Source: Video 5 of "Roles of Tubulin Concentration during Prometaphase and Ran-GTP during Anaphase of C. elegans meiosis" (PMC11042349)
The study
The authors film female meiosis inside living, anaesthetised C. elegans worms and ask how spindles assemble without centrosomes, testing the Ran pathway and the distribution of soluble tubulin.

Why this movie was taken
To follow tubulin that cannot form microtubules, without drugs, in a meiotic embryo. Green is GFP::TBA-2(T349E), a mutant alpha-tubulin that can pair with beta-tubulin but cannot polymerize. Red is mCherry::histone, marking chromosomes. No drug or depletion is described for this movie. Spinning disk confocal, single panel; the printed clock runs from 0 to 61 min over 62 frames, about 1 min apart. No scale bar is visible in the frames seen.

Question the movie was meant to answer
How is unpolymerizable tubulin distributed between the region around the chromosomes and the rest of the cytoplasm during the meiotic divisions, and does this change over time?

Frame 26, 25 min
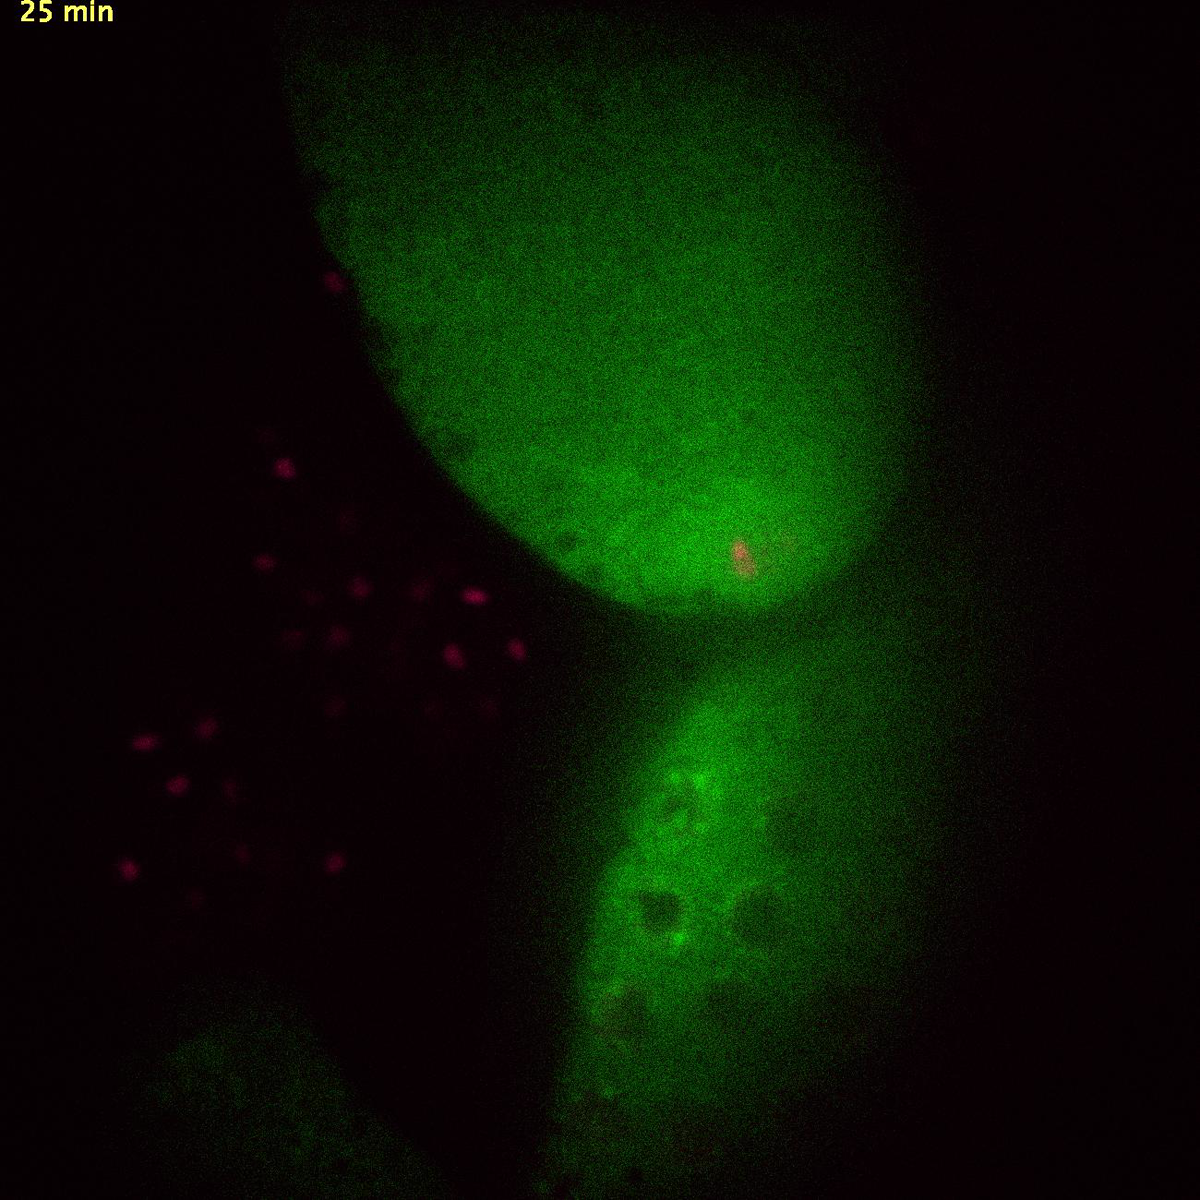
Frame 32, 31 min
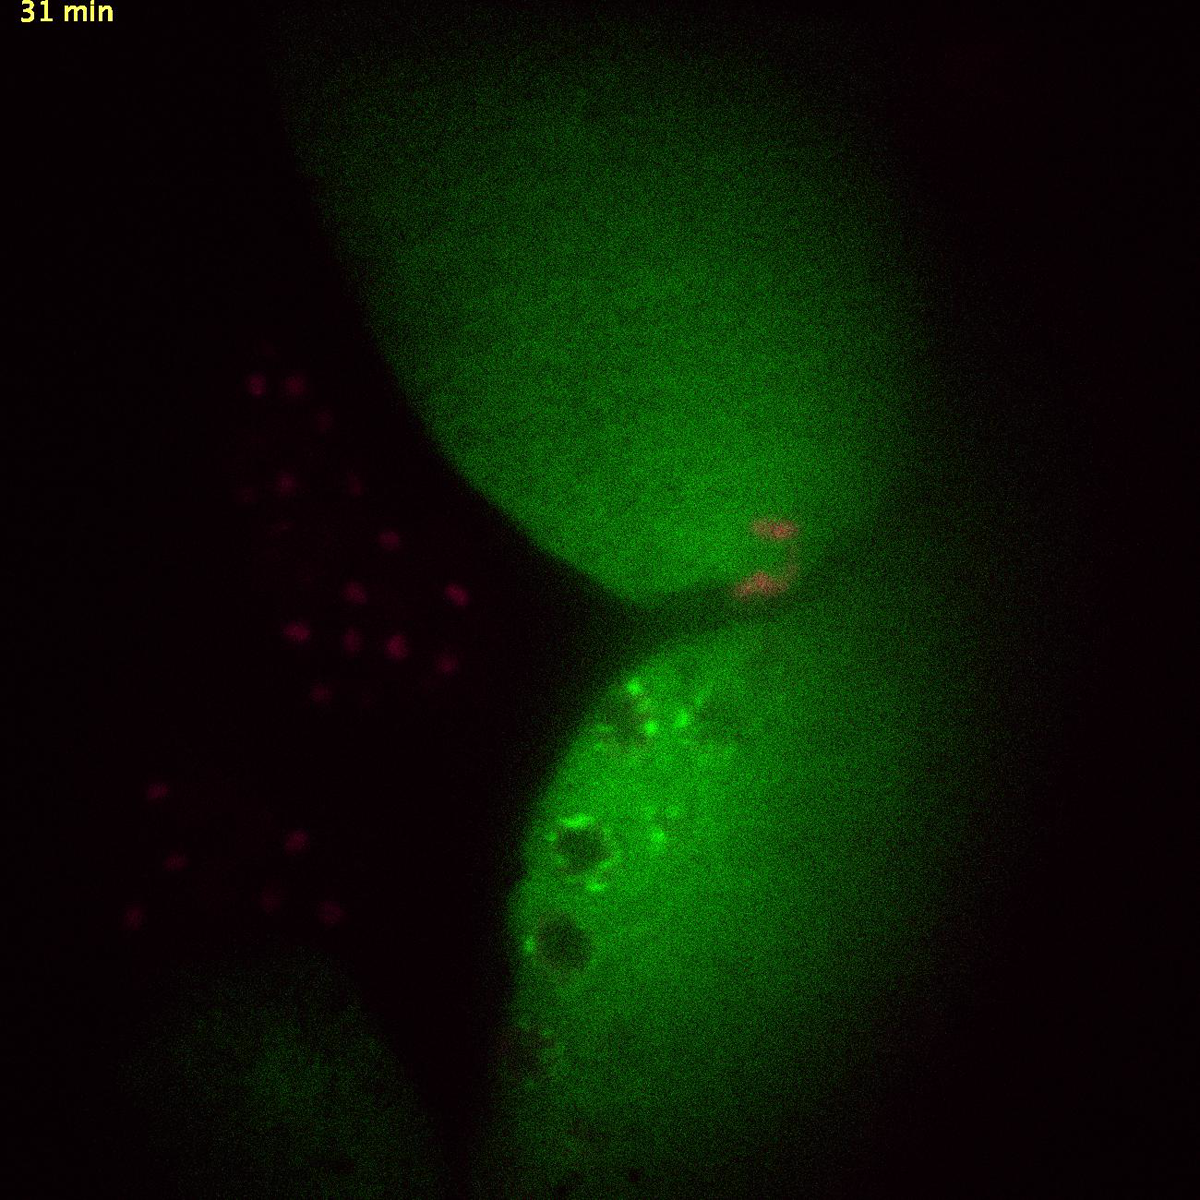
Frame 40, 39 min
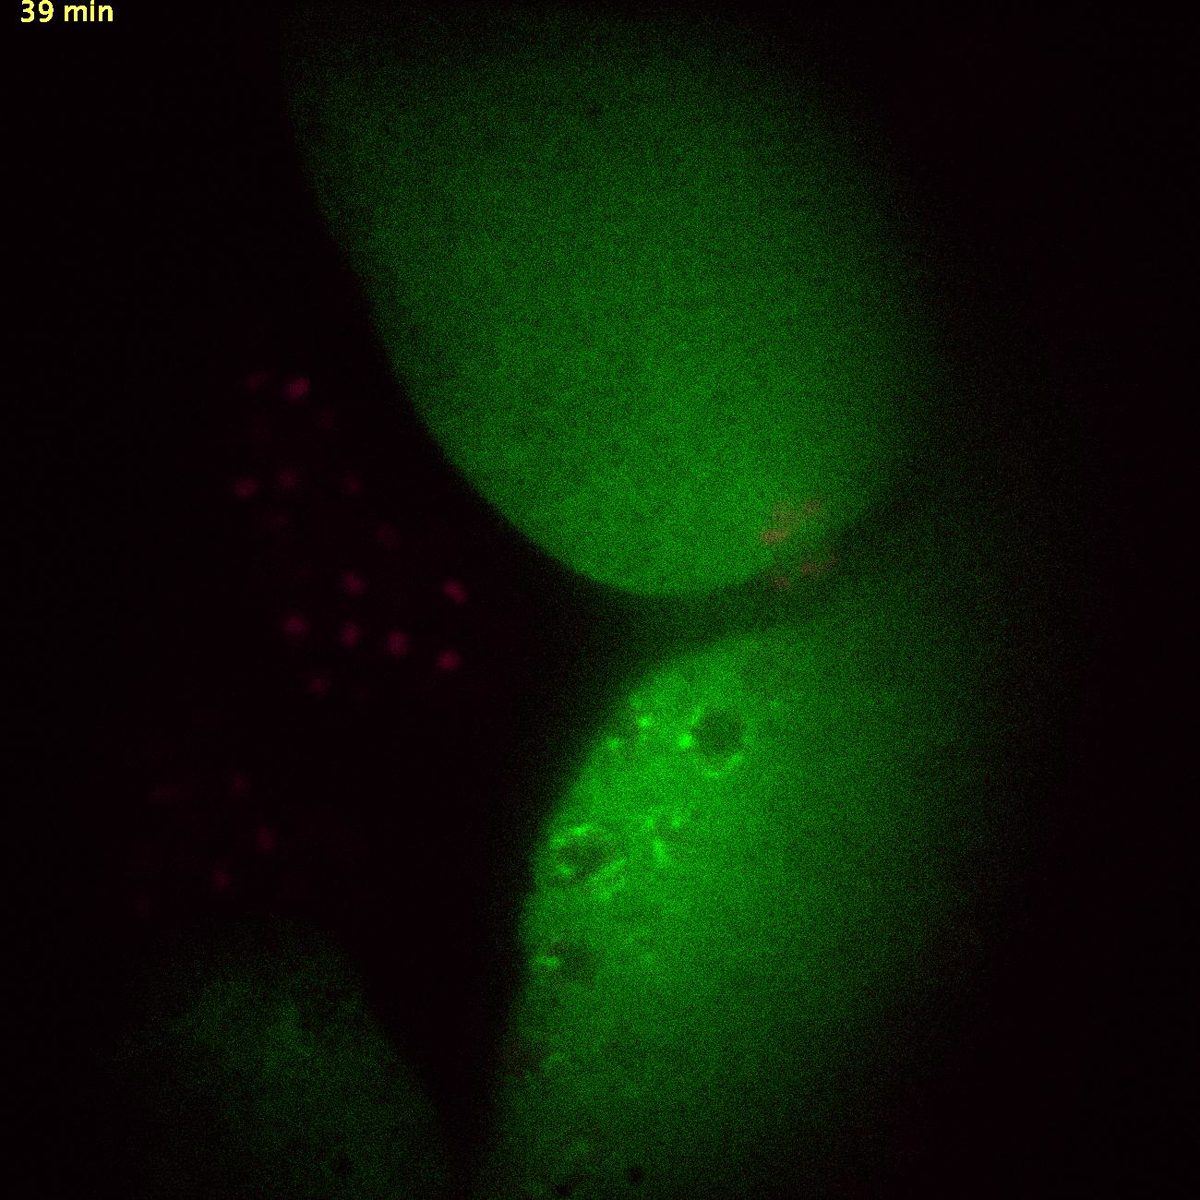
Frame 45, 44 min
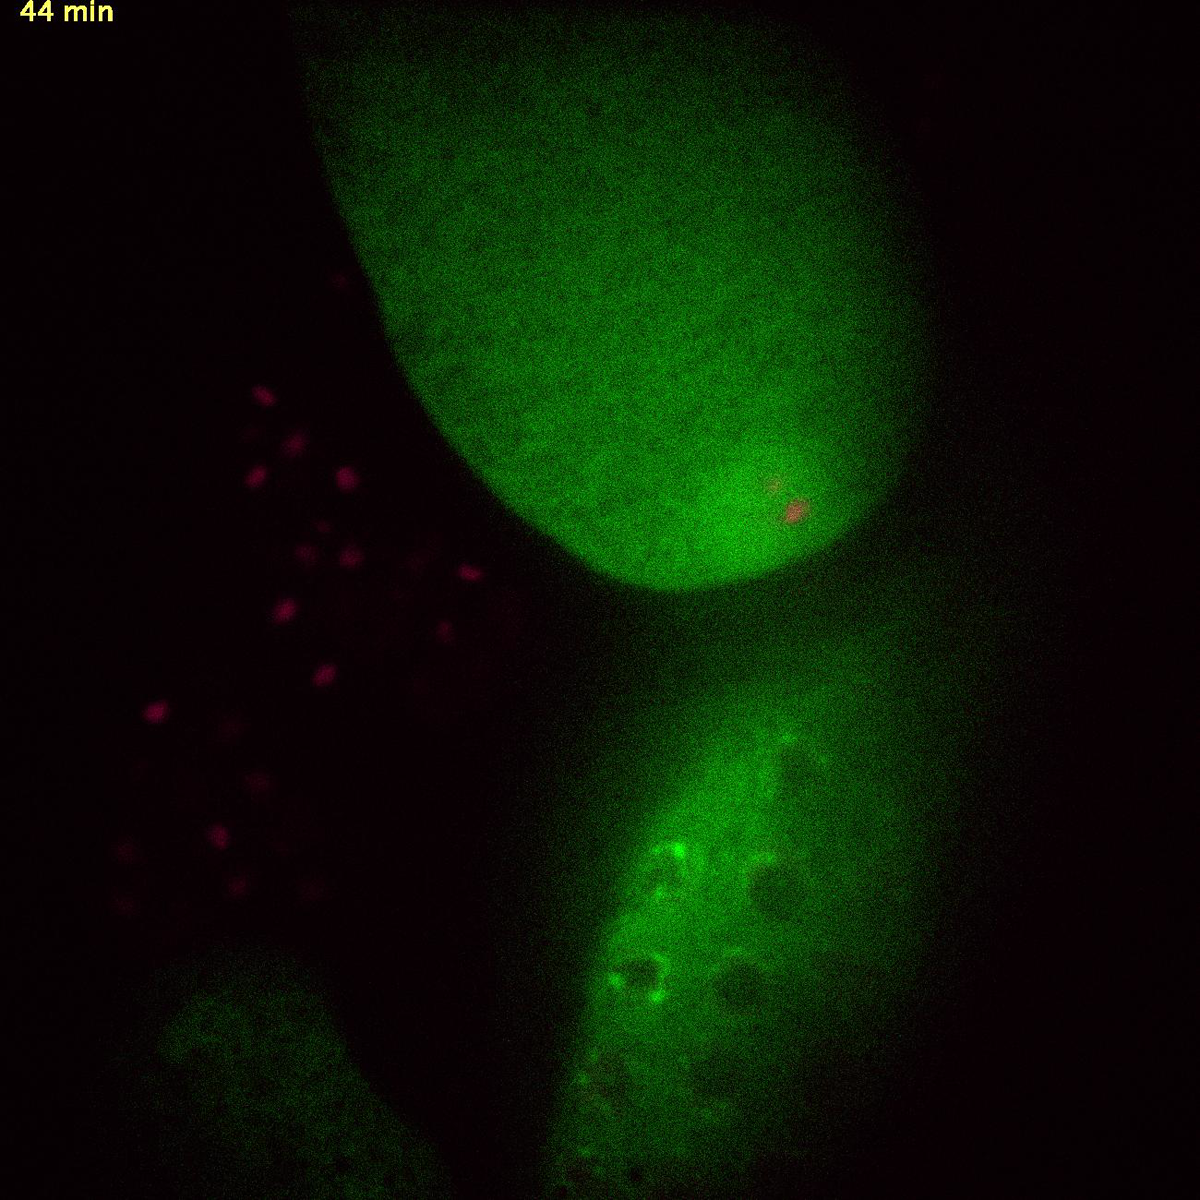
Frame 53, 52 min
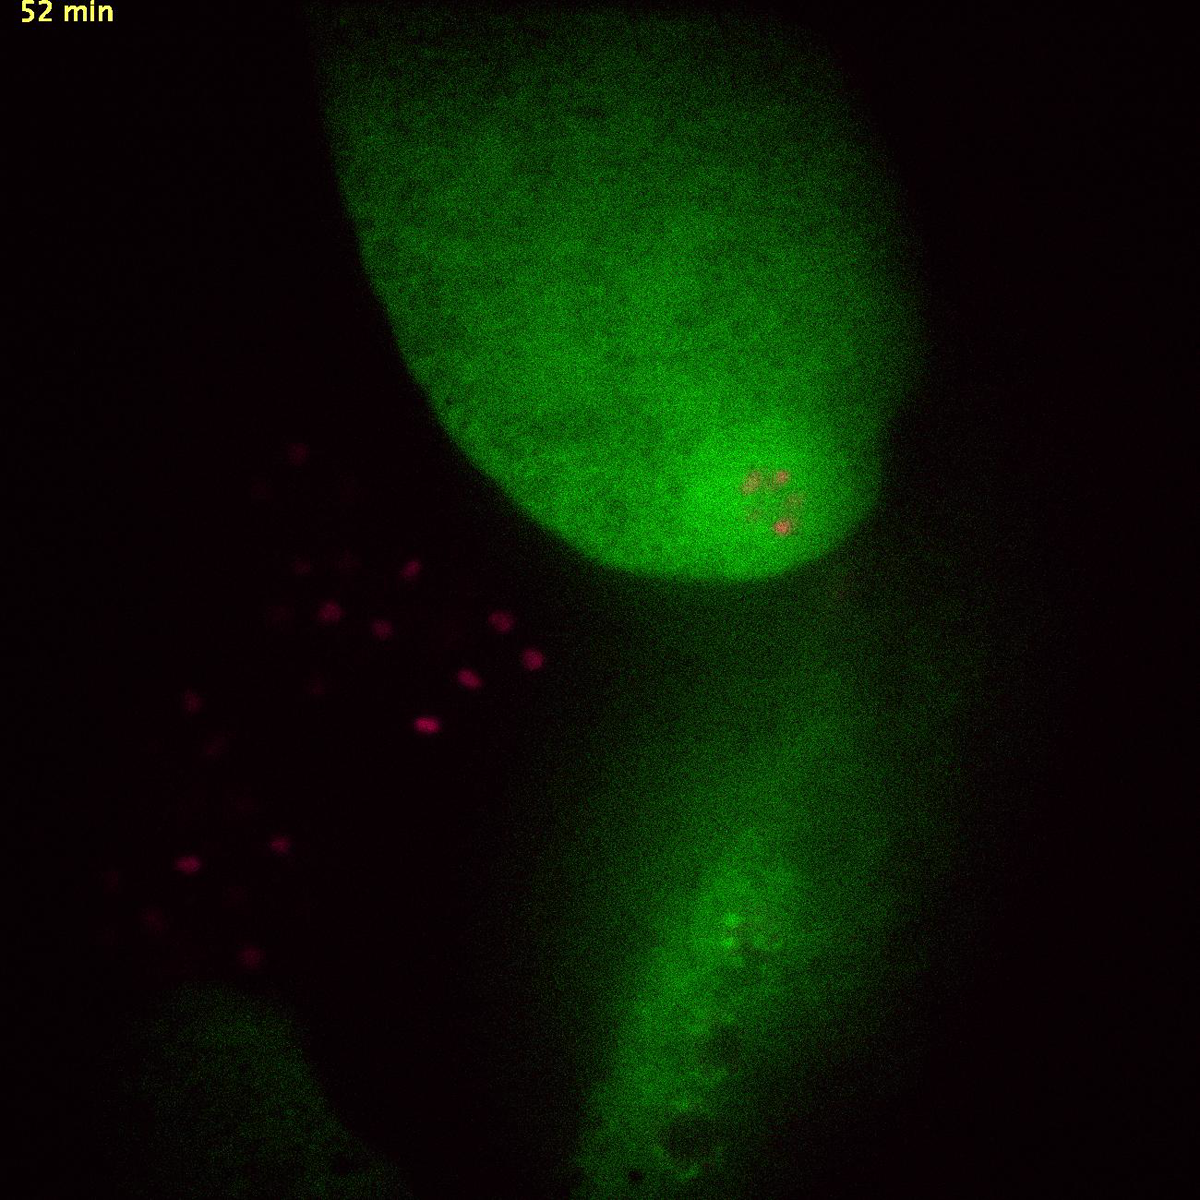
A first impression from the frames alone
The chromosome region goes from rich in soluble tubulin before anaphase to poor in it during anaphase. Frames: mutant tubulin is clearly enriched around the chromosomes through about 22 min and again at 43-52 min. At 33-36 min a rounded tubulin-poor area lies between the separating sets and extends beside the outer set. At 57-60 min the chromosomes sit in a rounded patch dimmer than the neighbouring cytoplasm. Dispersal of an organelle-excluding envelope predicts a return to even brightness; it does not predict depletion. Inference: something in late anaphase may displace non-polymerizing dimers, such as dense midzone microtubules, packed chromatin or returning organelles. A membrane cleft (meiosis I) or a thin cell edge (meiosis II) could look the same.

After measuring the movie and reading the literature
Tubulin-poor zone around separating chromosomes not established
In one filmed worm embryo, free tubulin gathered around the chromosomes spreads out again when they separate, as the authors reported, and the dark patches that look like tubulin loss are mostly explained by an infolding at the cell edge, the chromosomes themselves and the dim edge of the embryo.

The tests that would settle this, a membrane marker, a z-stack and more embryos, cannot be run: the movie shows one embryo in one plane.

In worm oocytes, tubulin that cannot polymerise collects around the meiotic chromosomes while sheets of ER enclose the spindle. The first reader proposed that this space becomes poorer in tubulin than the rest of the cell during anaphase.

The rise and fall occurs in 2 of 2 divisions. Relative to interior cytoplasm, green between chromosomes was 1.35-1.62 in most frames before anaphase I, 0.95-1.06 in early anaphase I, 1.31-1.45 at metaphase II and 0.78-0.93 in anaphase II. The paper reports and plots this cycle, with anaphase at about 1:1. Only a fall below 1 would be new.

In meiosis I the dark area is nearly as dark as the gap outside the embryo (60-72 against 57-64; cytoplasm 87-98) and joins it in 4 of 5 frames. By frames 36-37 it is an open notch. This fits an ingressing furrow, and such ingression is known; that it is membrane is inferred. Between the sets green was 91-99 in frames 33-34, then 77-86 once the notch lay alongside, which blur could explain but was not tested.

Meiosis II is less settled. The chromosomes lie near a sloping edge where green falls outward, so distant cytoplasm is an unfair reference. Against cytoplasm at the same edge distance on one side, the ratio is 1.21-1.31 in 5 of 5 frames, and chromatin is 0.74-0.81 of its surroundings. Frame 62 shows the chromosomes in a separate body behind a furrow. Against this, a two-sided profile finds the gap between chromosomes at 0.83-0.94 of its neighbours in 3 of 3 measurable frames, and the opposite reference gives about 1.0 and 0.93 at frames 57 and 61. A local index puts the patch within or above null sites, and a synthetic 20% hole would have fallen below them in 4 of 5 frames; yet that index is no lower here than at metaphase II, so it cannot exclude a small dip.

A passive protein of similar size shows no obvious dark zone in anaphase, in one dim movie judged by eye. The only other movie of this mutant tubulin ends before anaphase.

The dispersal is already reported. A strong depletion is not supported: most of the darkness is anatomy and optics. A drop of 6-17% among the chromosomes remains untested, and no mechanism for it was examined.

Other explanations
Rival A, true displacement of free tubulin inside the cell (by midzone microtubules, chromatin packing or organelles; about 10%). For: raw 0.78-0.82 at frames 58-61; 6-17% dip at frames 57-59. Against: one-sided edge-matched ratios above 1; on-axis midzone 91-99 at frames 33-34. No cause was tested. 
Rival B, focus or stage change as main cause (about 10%). For: view changes at frames 44-46 and 61-62; dimming near the edge could reflect tilt. Against: frames 57-60 hold a stable view with the patch. 
Rival C, bleaching or display scaling (about 2%). Against: interior reference 108-128 through frames 45-62. 
Chromatin exclusion is part of the favoured account, not a separate rival; it does not explain the meiosis I notch.

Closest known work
Nearest, opened: PMC11042349, the source; same movie, reports rise, fall to 1:1, second rise and fall; does not report a fall below 1. PMC11222656, opened: published version, same result. PMC10569601, opened in passages: polar-body contractile ring and cortical ingressions in C. elegans meiosis I; same kind of infolding, no free-tubulin probe. Search results only, not opened: PMC7571700 (CLS-2, ingression and polar body extrusion), PMC12495482 (ER exclusion from the metaphase spindle). Left as new: nothing established; only an untested 6-17% dip in one embryo.

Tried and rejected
Raw ratio to distant cytoplasm seemed to support depletion but ignores the edge gradient. Planar index: biased upward near a curved edge and equal at metaphase and late anaphase, so neither enrichment nor evenness is claimed from it; at best it argues against a hole of about 20%. Frames 28-30 have only 14-74 usable pixels for it. One-sided edge matching is weakened by two-sided profiles. Needed but not possible or not done: membrane marker, z-stack, blur correction around chromatin, more embryos, measured GCN4-pLI profile. Four searches for anaphase depletion of free tubulin found none.

